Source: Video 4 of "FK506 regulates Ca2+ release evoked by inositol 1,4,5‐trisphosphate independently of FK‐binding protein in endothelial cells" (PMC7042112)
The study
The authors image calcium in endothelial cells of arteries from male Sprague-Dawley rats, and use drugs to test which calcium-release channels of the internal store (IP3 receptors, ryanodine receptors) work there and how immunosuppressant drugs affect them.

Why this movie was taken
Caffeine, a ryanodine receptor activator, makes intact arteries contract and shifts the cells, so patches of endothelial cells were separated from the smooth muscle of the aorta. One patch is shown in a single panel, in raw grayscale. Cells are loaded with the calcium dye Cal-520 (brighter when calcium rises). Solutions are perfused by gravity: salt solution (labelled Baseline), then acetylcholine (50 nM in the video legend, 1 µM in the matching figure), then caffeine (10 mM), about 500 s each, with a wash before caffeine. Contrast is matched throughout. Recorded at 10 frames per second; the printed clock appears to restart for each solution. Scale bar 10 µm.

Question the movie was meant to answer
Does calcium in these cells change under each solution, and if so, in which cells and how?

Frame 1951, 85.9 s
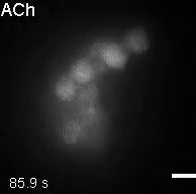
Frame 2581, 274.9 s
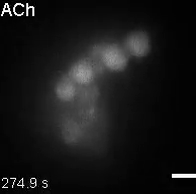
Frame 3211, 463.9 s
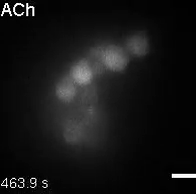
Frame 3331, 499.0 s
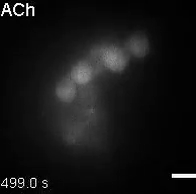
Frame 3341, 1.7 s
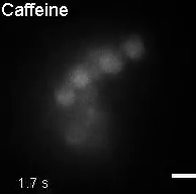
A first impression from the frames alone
The 8 s rhythm is exactly three display samples, so its period and phase could be aliased. Seen: the printed clock values fit one continuous series in 2.7 s steps across all three blocks (for example 43.2, 126.9 and 213.3 s in salt; 13.0 and 48.1 s in acetylcholine; 1.7 and 26.0 s in caffeine). The movie therefore seems to show one image per 27 raw frames. The listed late peaks (463.9, 472.0, 480.1, 488.2 s) are 8.1 s apart, exactly three steps. Established: sampling at 2.7 s cannot distinguish an 8.1 s rhythm from one of about 4.05 s or 2.03 s, and three samples per cycle give only coarse phase. Inference: 8 s is a plausible IP3 receptor cycle and may be real, but the rhythm shared with the bridge, its regularity and the out-of-step phase are less secure than the notes imply. A companion movie with the same sampling would not settle this.

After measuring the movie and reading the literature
The eight-second calcium rhythm is probably genuine
Two cells seem to pulse with calcium about every 8 seconds in a thinned copy of the movie that shows one picture every 2.7 seconds; that copy could disguise a faster beat, but in a finely sampled companion movie none of 90 cells beat fast enough to be disguised, so a true rhythm of about 8 seconds is more likely though not proven for these two cells.

The decisive test could not be run: the frames between our samples were not available. What follows is indirect.

Under acetylcholine, cells in this aortic endothelial patch give one large calcium rise and then repeated pulses. The middle arc cell and the blurred bridge cell pulse about every 8 s and are nearly flat at baseline and in caffeine. The first reader warned that 8 s is three samples, so a 4 s or 2 s rhythm could hide there.

The arithmetic is right, but the limit is misplaced. Our frames are 2.7 s apart because the scan kept every ninth file frame; the file's 5000 frames over about 1500 s imply about 0.3 s. The authors recorded at 10 frames per second. The period is 7.7-8.2 s, not exactly three samples, although 33 of 42 and 35 of 42 intervals land on three samples, so the grid flatters the regularity.

Is 8 s nevertheless false? Probably not. In the companion acetylcholine movie, intact mesenteric cells sampled every 0.33 s include 0 of 90 with a dominant period too fast for 2.7 s sampling. Of 20 that look like 7.5-8.6 s when thinned, 18 really are 7-9.2 s and none is near 4 s. Thinning to five intervals leaves their period near 7.5 s, whereas traces artificially sped up to 4 s shift visibly. A 4 s bridge rhythm would need pulses about 1.5 s wide; 7 of 694 companion pulses are that narrow.

Evidence against is real. After direct IP3 release, 62 of 157 intervals and 7 of 33 cells are faster than 5.4 s, and carotid endothelium reaches 0.267 Hz (PMC5157078). The width test is weaker for the middle cell, and the companion is another vessel. I therefore give 8 s 88% and 4 s 10%, for these two cells only.

The phase caution is partly right. The cells hold a steady phase for about 120 s, then drift from about +50 to -160 degrees. There is no fixed phase over the block; brief coupling is neither shown nor excluded (P = 0.07).

The paper's Fig 3b shows another patch, with smooth peaks about 21 s apart and no regular fast component, which speaks against fast beating there but does not confirm 8 s here. Fig 1a reports about 6 s events. Nearest known work has a mean of 0.106 Hz, about 9 s (PMC5157078).

Seen: a roughly 8 s pattern in thinned samples. Untested: the native trace, the mechanism and coupling. Verdict: a fair caution about a thinned copy, not a biological finding.

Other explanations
1. True period about 4.05 s, aliased (about 10%). For: exact alias arithmetic; fast S2 intervals (62/157) and 7/33 fast cells; carotid tail to 0.267 Hz. Against: 0/90 S1 cells under ACh; bridge pulses would be narrower than 687/694 S1 pulses.
2. True period about 2.03 s (about 1%). Against: shorter than the median S1 pulse width of 2.59 s; above the published 0.267 Hz maximum.
3. Grid exaggerates regularity (likely, about 85%, compatible with the best explanation): 33/42 and 35/42 intervals fall on three samples, each peak timed only to about +-1.35 s.
4. Lamp, focus or movement rhythm (about 1%): SD falls 8- to 11-fold outside ACh, and cells differ in period.
5. Bridge signal is spill from the middle cell (about 5%): whole-block coherence 0.05 and changing phase, but some mixing is not excluded.

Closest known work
PMC5157078 (opened at passages), nearest: rat carotid endothelium, Cal-520, 10 Hz, flow; whole-cell waves 0.017-0.267 Hz in 751 cells, mean 0.106 +- 0.020 Hz (about 9.4 s). Same laboratory, dye and period range; differs in vessel, stimulus and intact tissue. Its tail leaves about 4 s possible.
PMC4836367 (opened at passages): asynchronous oscillations after ACh in intact artery, with small cell groups that stay linked; notes asynchrony in endothelial tubes and sheets. Resembles the changing phase here; not tested.
PMC7042112 (source, opened).
PMC4873241 (abstract in search only, a check, not opened).
Left as new: nothing biological; only the period of this one unpublished trace.
The one aliasing search returned MRI/optics papers only.

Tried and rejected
Native-step reading of the main file: not possible.
Time-arrow test: the middle cell looks forward-running (peak+1 minus peak-1 = 6.27 +- 2.09 grey levels), the bridge does not (0.39 +- 0.83); calibration on S1 overlaps for true and aliased traces (0.13 vs -0.15), so it decides nothing.
"Independent oscillators" (my earlier wording): withdrawn, since locking is 0.95 in the first 120 s and local locking has P = 0.07.
S2 as simple support (my earlier wording): withdrawn; it partly speaks against. Its loosest peak finder gave 2 peaks in 119 cells before uncaging, so the fast peaks are not detector noise, but damped secondary peaks after a flash may not equal a steady rhythm.
Fig 3b as this cell's raw trace: different patch.

